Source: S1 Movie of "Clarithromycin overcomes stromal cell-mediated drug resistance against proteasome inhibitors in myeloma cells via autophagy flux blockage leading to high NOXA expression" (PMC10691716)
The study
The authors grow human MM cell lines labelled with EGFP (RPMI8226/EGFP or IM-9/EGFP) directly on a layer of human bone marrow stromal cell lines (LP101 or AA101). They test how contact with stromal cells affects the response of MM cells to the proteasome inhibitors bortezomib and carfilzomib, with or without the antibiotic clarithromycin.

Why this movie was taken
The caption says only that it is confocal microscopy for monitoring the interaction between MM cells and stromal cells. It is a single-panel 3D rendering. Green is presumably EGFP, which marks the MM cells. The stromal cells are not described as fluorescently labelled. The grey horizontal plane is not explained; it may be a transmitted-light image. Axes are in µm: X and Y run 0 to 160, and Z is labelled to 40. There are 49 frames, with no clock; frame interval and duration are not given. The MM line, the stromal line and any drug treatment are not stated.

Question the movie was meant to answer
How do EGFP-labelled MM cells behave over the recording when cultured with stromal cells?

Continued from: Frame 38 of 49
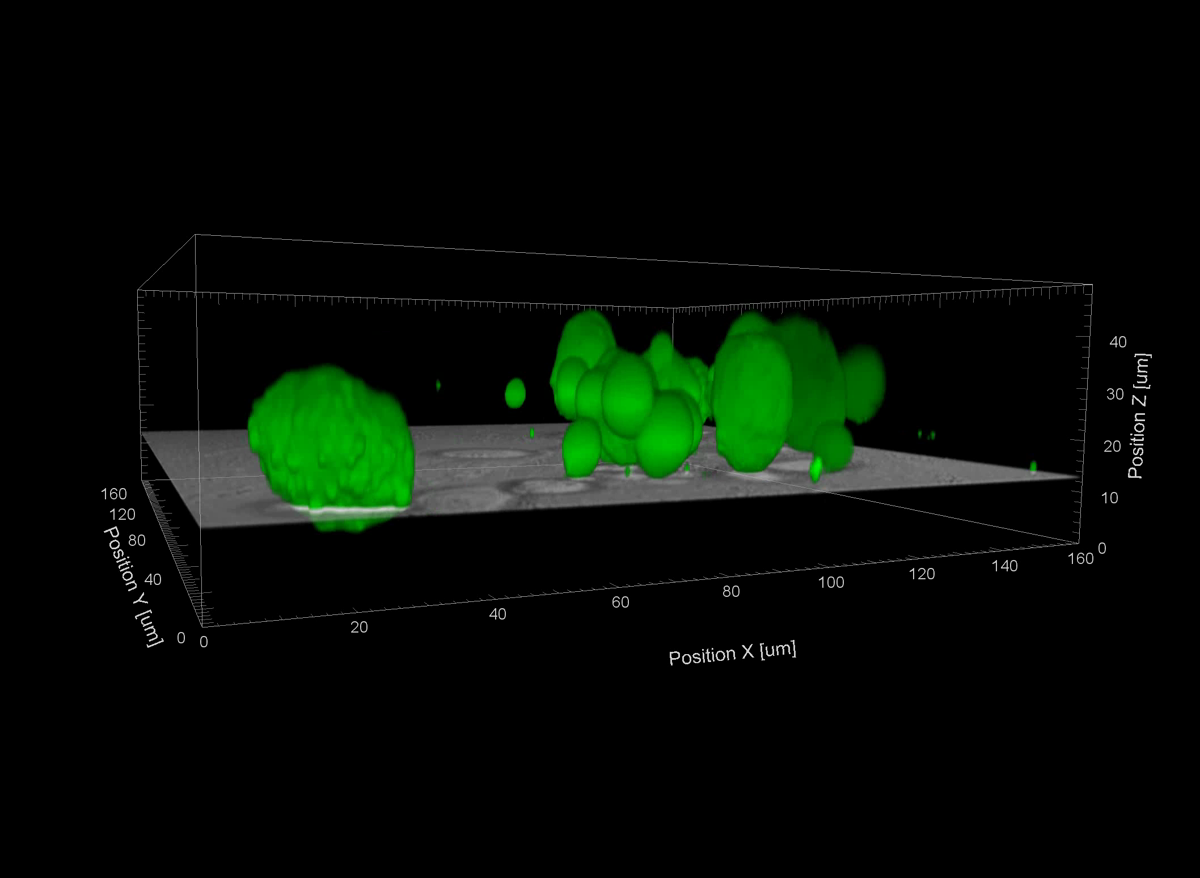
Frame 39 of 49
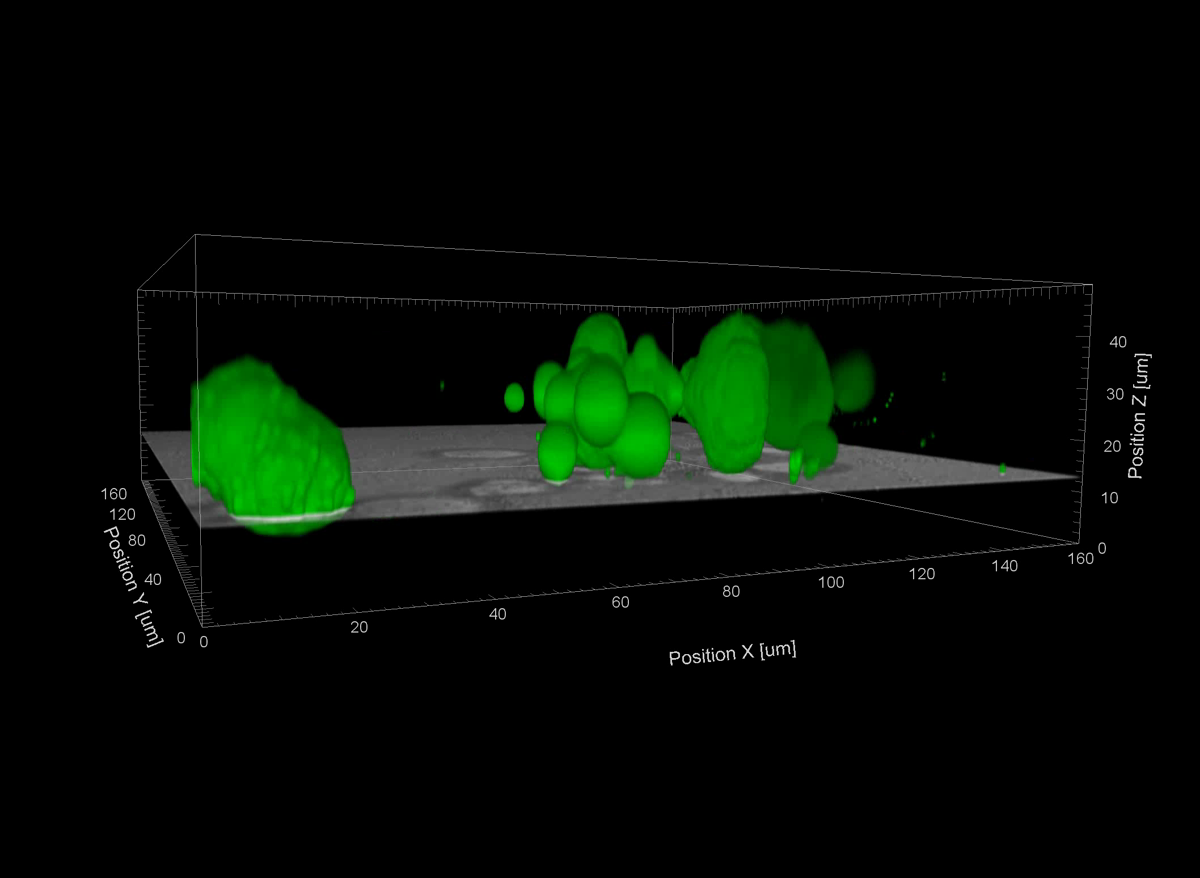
The lone end cell keeps travelling away from the cluster without a fixed anchor: its base moves about as far as its body, unlike its earlier strokes, where one end stayed put. It now leans outward, with a sloping shoulder trailing toward the cluster, and its many knobs give way to long ridges running down to the base. That suggests a cortex under tension over a sliding or quickly renewed foothold. The central cell and a loose speck shift the same way, however, so drift or flow probably carries part of this motion. The cell's flat outer side is the volume edge.

A new arc of fine EGFP-bearing beads appears beside the farthest rear cell, which looks dimmer and smaller. Beaded retraction fibres or apoptotic fragments could produce this, but the cell may simply be leaving the volume, and its link to the beads is unproven.

The central cell's blebs stay large and sealed. The shed sphere barely moves, so the drift is not uniform.

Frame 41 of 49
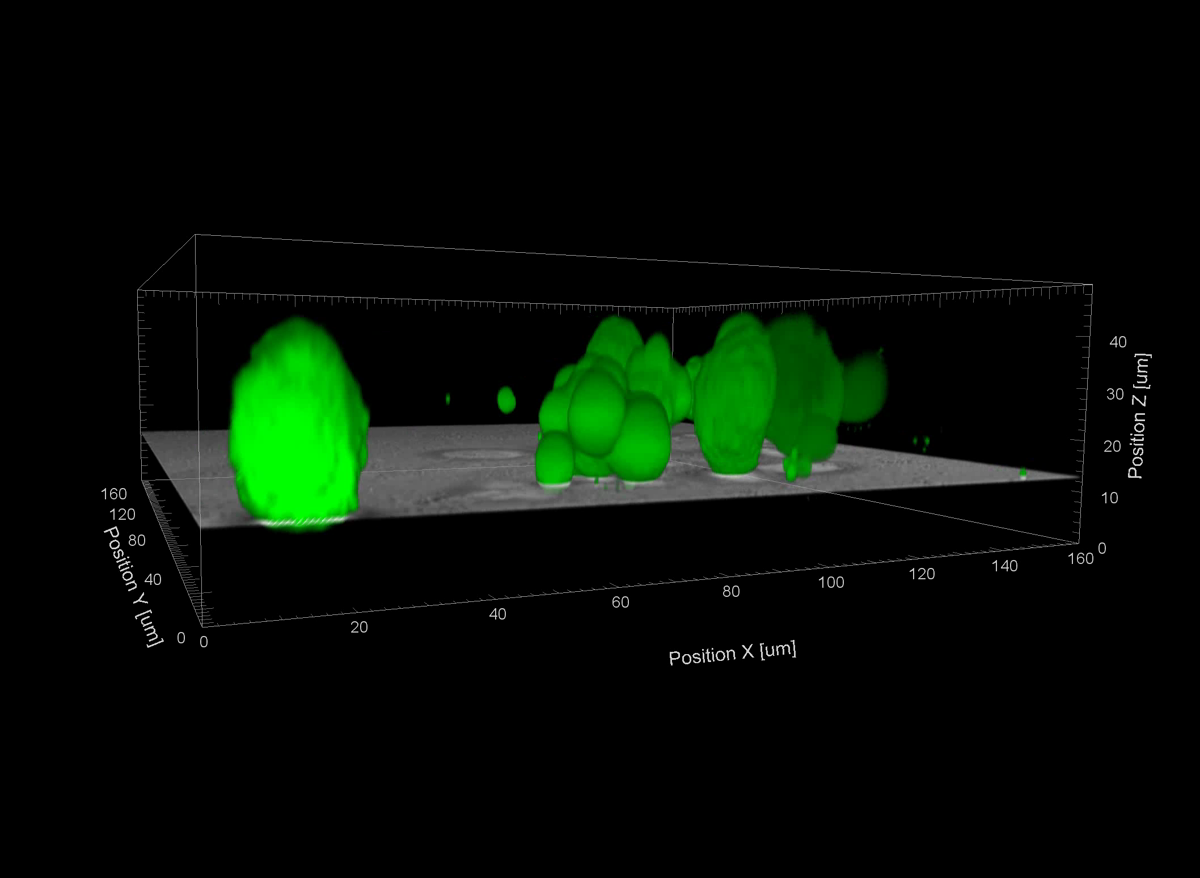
The lone end cell draws itself up and reverses its course, probably by cortical contraction over a weak, movable foothold. It first pulls its leaning body upright, becoming taller and lifting nearly all the part below the plane. Body and base then move together toward the cluster, with no tail left anchored behind. The central group and the shed sphere shift the opposite way in both steps, so shared drift, which I invoked before, cannot explain this reversal. Crawling on short-lived adhesions fits, but rolling of a loosely held cell remains possible. Its sudden brightness is the volume edge cutting through it, not more EGFP.

The farthest rear cell regains its outline but not its brightness, which stays well below that of the unchanged bright cell, and most of the bead arc beside it is gone. That weakens fragmentation but leaves two readings open: EGFP leaking from a failing membrane, or the cell slipping out of the imaged volume. The central cell's blebs stay large, smooth and sealed, so it remains in a slow, late death-like phase without visible rupture. The front cell's small leftover sphere persists beside the dim neighbour.

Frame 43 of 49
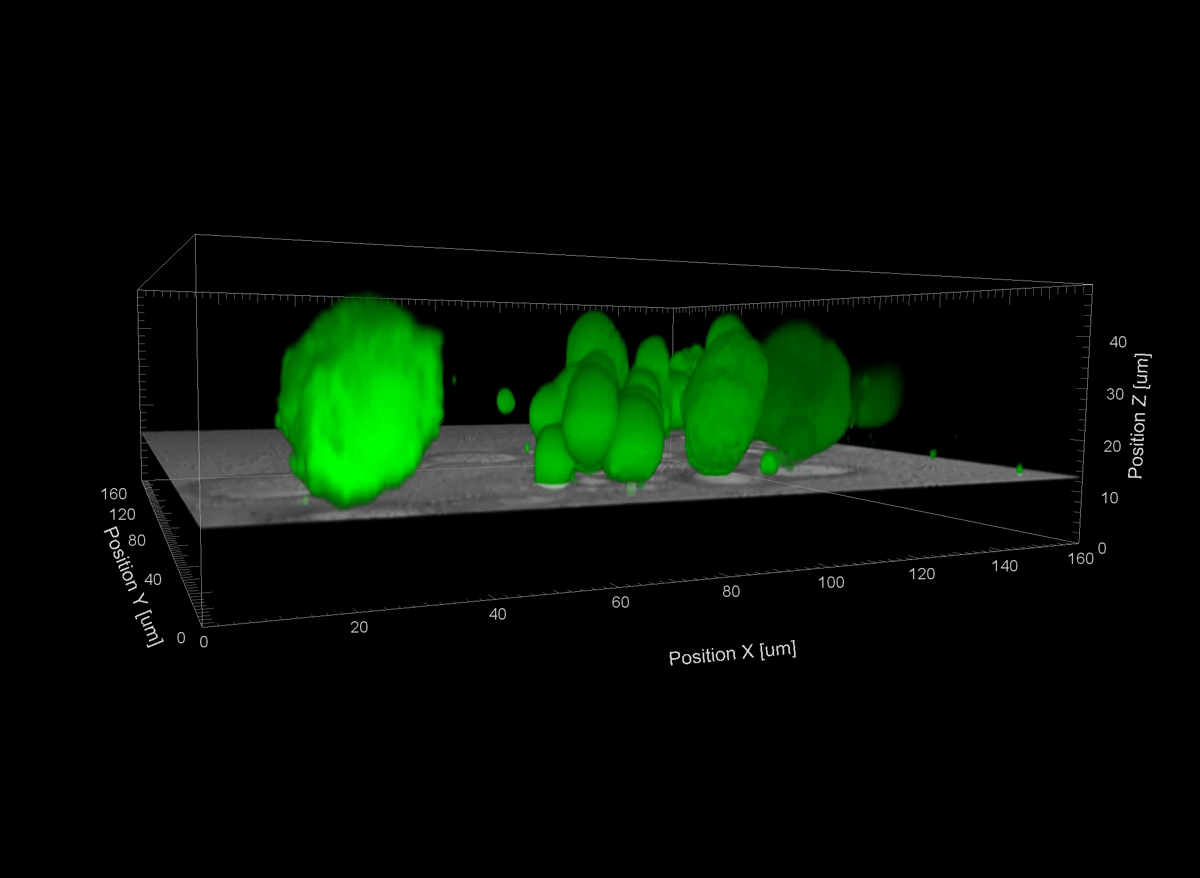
The lone end cell probably lets go of its footing and swings its bulk toward the cluster. It first broadens while its base draws up from the plane, leaving a knob on the outer side; one frame later the whole body has shifted by roughly a third of its width, top-heavy over a tapered base. A tiny EGFP-bearing speck remains near the outer edge of that base. Cortical contraction pulling free of a small adhesion would leave such a speck, as when it abandoned its earlier anchor, though rolling or flow could also carry a loosened cell. The central group shifts slightly the other way, so shared drift is not enough. The darker patches on the lone cell's cut face may be EGFP-poor nucleus or vacuoles.

The central cell's blebs elongate and rearrange but stay smooth and sealed. The dim neighbour, now less covered by the bright cell, looks broad and smooth and reaches lower, so it may be swelling or coming nearer. The front cell's small leftover sphere loses its separate outline against it, by merging or overlap, and the bright fragments at the old foot reduce to one rounded body. The farthest rear cell fades further.

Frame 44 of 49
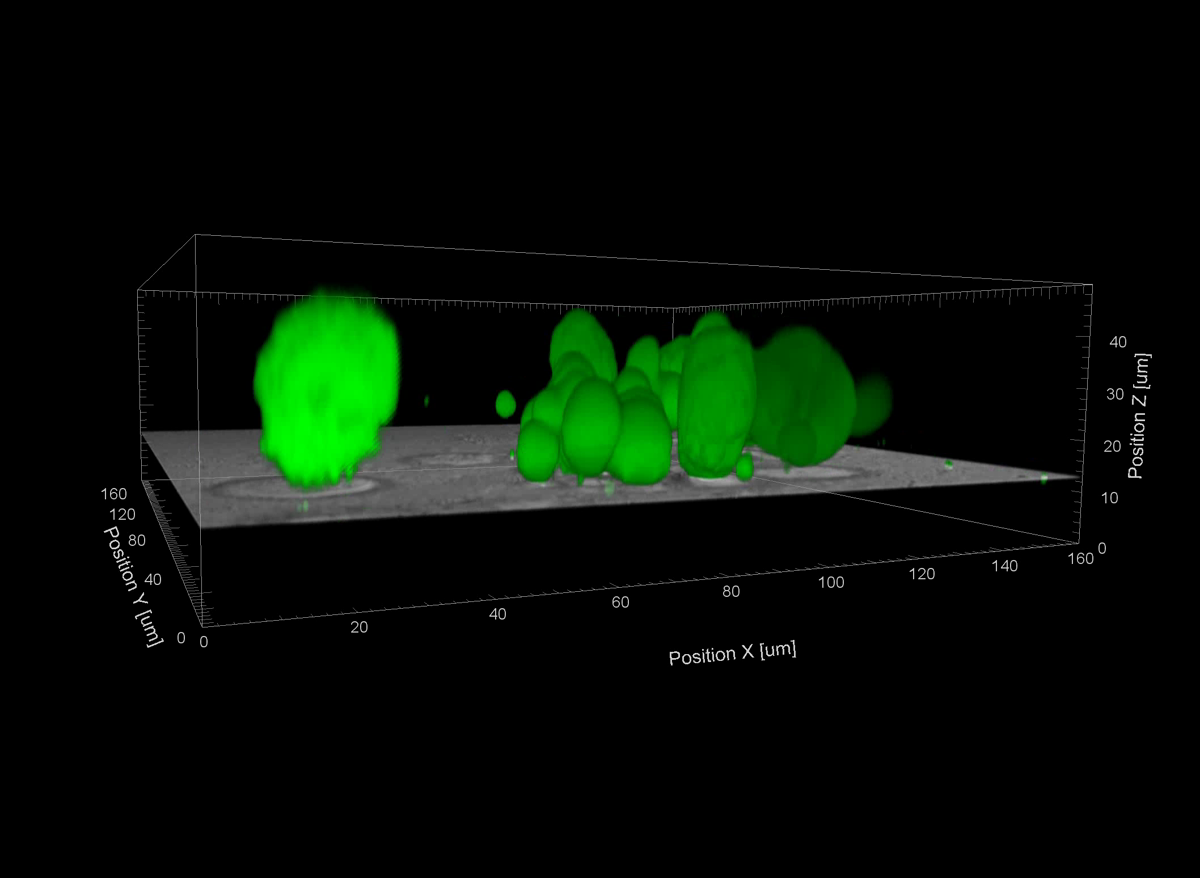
The lone end cell rebounds away from the cluster and draws in, so the swing I described was not the start of sustained travel. Its body narrows, its knobbed shoulder disappears and its underside lifts, leaving short finger-like projections at the base. Cortical contraction with retraction from weak contacts would explain this, though a loosened cell could also roll back and some narrowing may come from the volume edge. The tiny EGFP-bearing speck stays nearly in place while the body moves above it, which supports an adhesive remnant left on the surface.

The central group shifts partly the same way, but the shed sphere stays still and specks on the far side move oppositely, so uniform drift is not enough. The central cell's blebs separate into more distinct ovals, still smooth and sealed. The dim neighbour stays broad and smooth, with a faint darker disc low on it where the front cell's leftover sphere had been.

Oval halos in the plane lie beneath several myeloma cells, so the curved outline I suggested was a stromal margin was more likely a myeloma cell's own transmitted-light shadow.

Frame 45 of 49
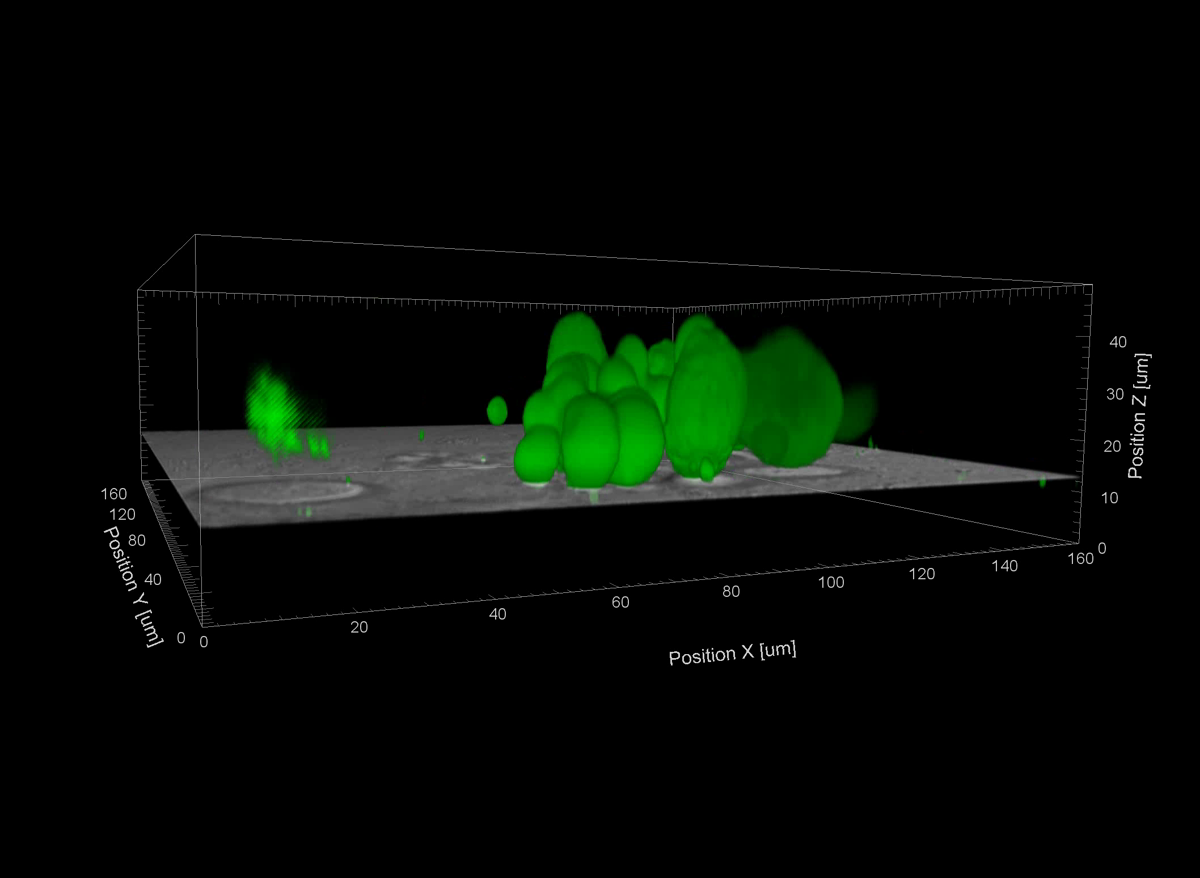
The lone end cell has most likely slid out through the near side of the imaged volume, not burst: it loses nearly all its visible bulk in one step, but what remains is a bright, ragged slice at the volume edge. Its oval transmitted-light halo also persists, shifted slightly away from the cluster, so a cell body is probably still there just outside the volume. Sudden rupture would also empty a cell of EGFP, and a dead ghost could keep a halo, so lysis is not fully excluded. The specks beneath its old base stay put, again consistent with adhesive remnants left on the surface.

The central group, the shed sphere and the dim neighbour all shift the same way while those specks do not, so flow past loosely held cells, more than movement of the stage, may carry part of this exit. The intact-looking bright cell broadens, and a small EGFP-bearing body near its base passes in front of it, farther than the shared shift explains. The central cell's blebs press closer together in view but stay smooth and sealed. The farthest rear cell, smooth and still in place, grows fainter.

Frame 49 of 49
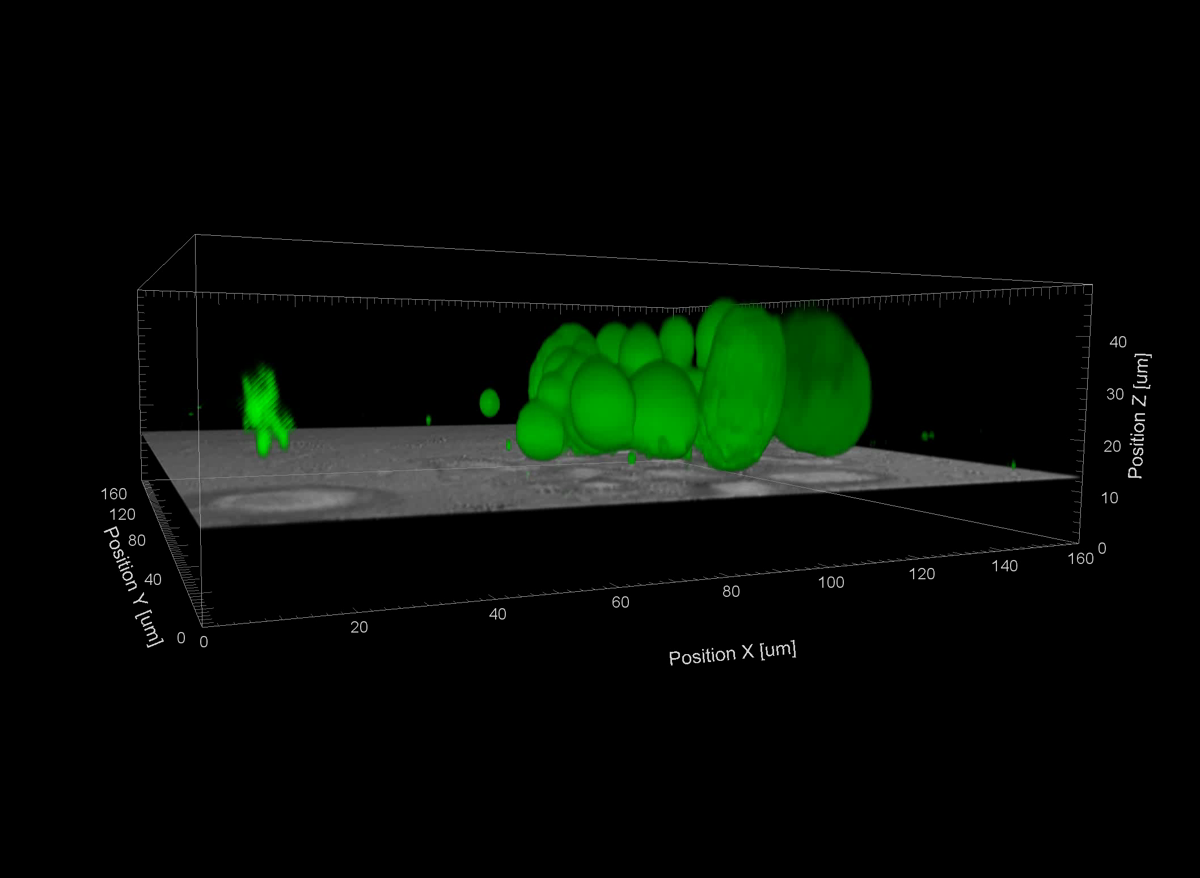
The lone end myeloma cell is probably still intact but hovering at the near edge of the volume: a broad EGFP-bearing slab returns, shrinks almost to nothing, then reappears as a small slice with two finger-like projections, while its transmitted-light halo persists. This reappearance makes the lysis I left open unlikely.

The central cell is still in a late, death-like phase. Its front blebs broaden, and the tall dome behind, which had probably shed a bleb before, gives way to several rounded lobes, either new blebbing of a further cell or rearranged neighbours. All stay smooth and EGFP-filled, so membranes probably remain sealed. The farthest rear cell fades out completely, by leaking its EGFP or leaving the volume. The dim neighbour ends broad, smooth and whole, partly covered by the bright cell, which leans and broadens.

Several cell bases and loose specks rise relative to the plane as the halos blur, so focus drift probably contributes; late clearance of the plane does not prove detachment.

Overall, wandering, reversible footing, asynchronous death-like blebbing and one probable membrane rupture coexist here, but the unseen stroma and unstated treatment leave their cause open.

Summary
Myeloma cells are malignant plasma cells. In other work, integrin contacts with marrow stroma support their survival. Here the stroma is unseen, so the movie shows only the tumour cells' side of the relationship.

From frames 1 to 19, EGFP-bearing cells wander, rise and slump, and renew their footings, probably through actomyosin contraction over reversible adhesions. The front cell holds a foot below the plane, moves inward over it by frame 13 and backs over it by frame 19.

At frame 21 this cell abruptly blebs. By frame 25 a smooth sphere has swollen in its place, and by frame 30 it is dimming while the foot is reduced to beads, which fits death-like ballooning. Between frames 31 and 32 the balloon vanishes, uncovering a dim neighbour and leaving a small sphere and fragments, most likely because it ruptured. The central cell smooths and loses its footing at frame 24 and erupts in blebs at frame 25; these become fewer, larger and smoother by frame 34 and remain EGFP-filled to frame 49. The lone end cell keeps changing shape and reversing, then mostly leaves the imaged volume around frame 45; its identity is less certain after frame 33, when a neighbour disappears beside it.

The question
The movie answers partly. The myeloma cells begin rounded, motile and repeatedly reattaching, with no sustained attraction to one another (frames 1–19). At least two then undergo death-like blebbing at different times (front cell, frame 21; central cell, frame 25). The first probably ruptures by frame 32, while the second stays sealed and the lone end cell stays active to at least frame 44. Frames 13, 25, 31, 32 and 49 show this progression best.

The movie does not show contact with stromal cells, because these cannot be identified. Without a death marker, apoptosis and rupture are inferred from shape and EGFP. Without the treatment, a control or a time scale, neither drug killing nor stromal protection can be judged, and rates cannot be given.

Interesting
1. The front cell and the lone end cell each kept one anchor while the body moved both toward and away from it (frames 10–19 and 25–32). The anchor may serve as front or rear, perhaps wedged beneath stroma. Confidence is moderate for the persistent anchor and low for wedging. Test with labelled stroma, F-actin and integrin imaging, and VLA-4 blockade.

2. The front cell's balloon dimmed by about a fifth from frame 24 to 30 and then vanished within one frame (31–32). Water entry may dilute EGFP or the membrane may leak slowly before sudden rupture, as in secondary necrosis. Confidence is moderate, since a shift behind its bright neighbour is not fully excluded. Test with annexin V, a membrane-impermeant DNA dye, a caspase reporter, total EGFP per cell, and NINJ1 loss (PMC10657445).

3. The central cell's many changing knobs became fewer, smooth blebs (frames 25–39), suggesting that cortical contraction fades while membranes stay sealed. Confidence is moderate for the sequence and low for the mechanism, as neighbours overlap. Test with membrane and myosin reporters plus ROCK and caspase inhibitors.

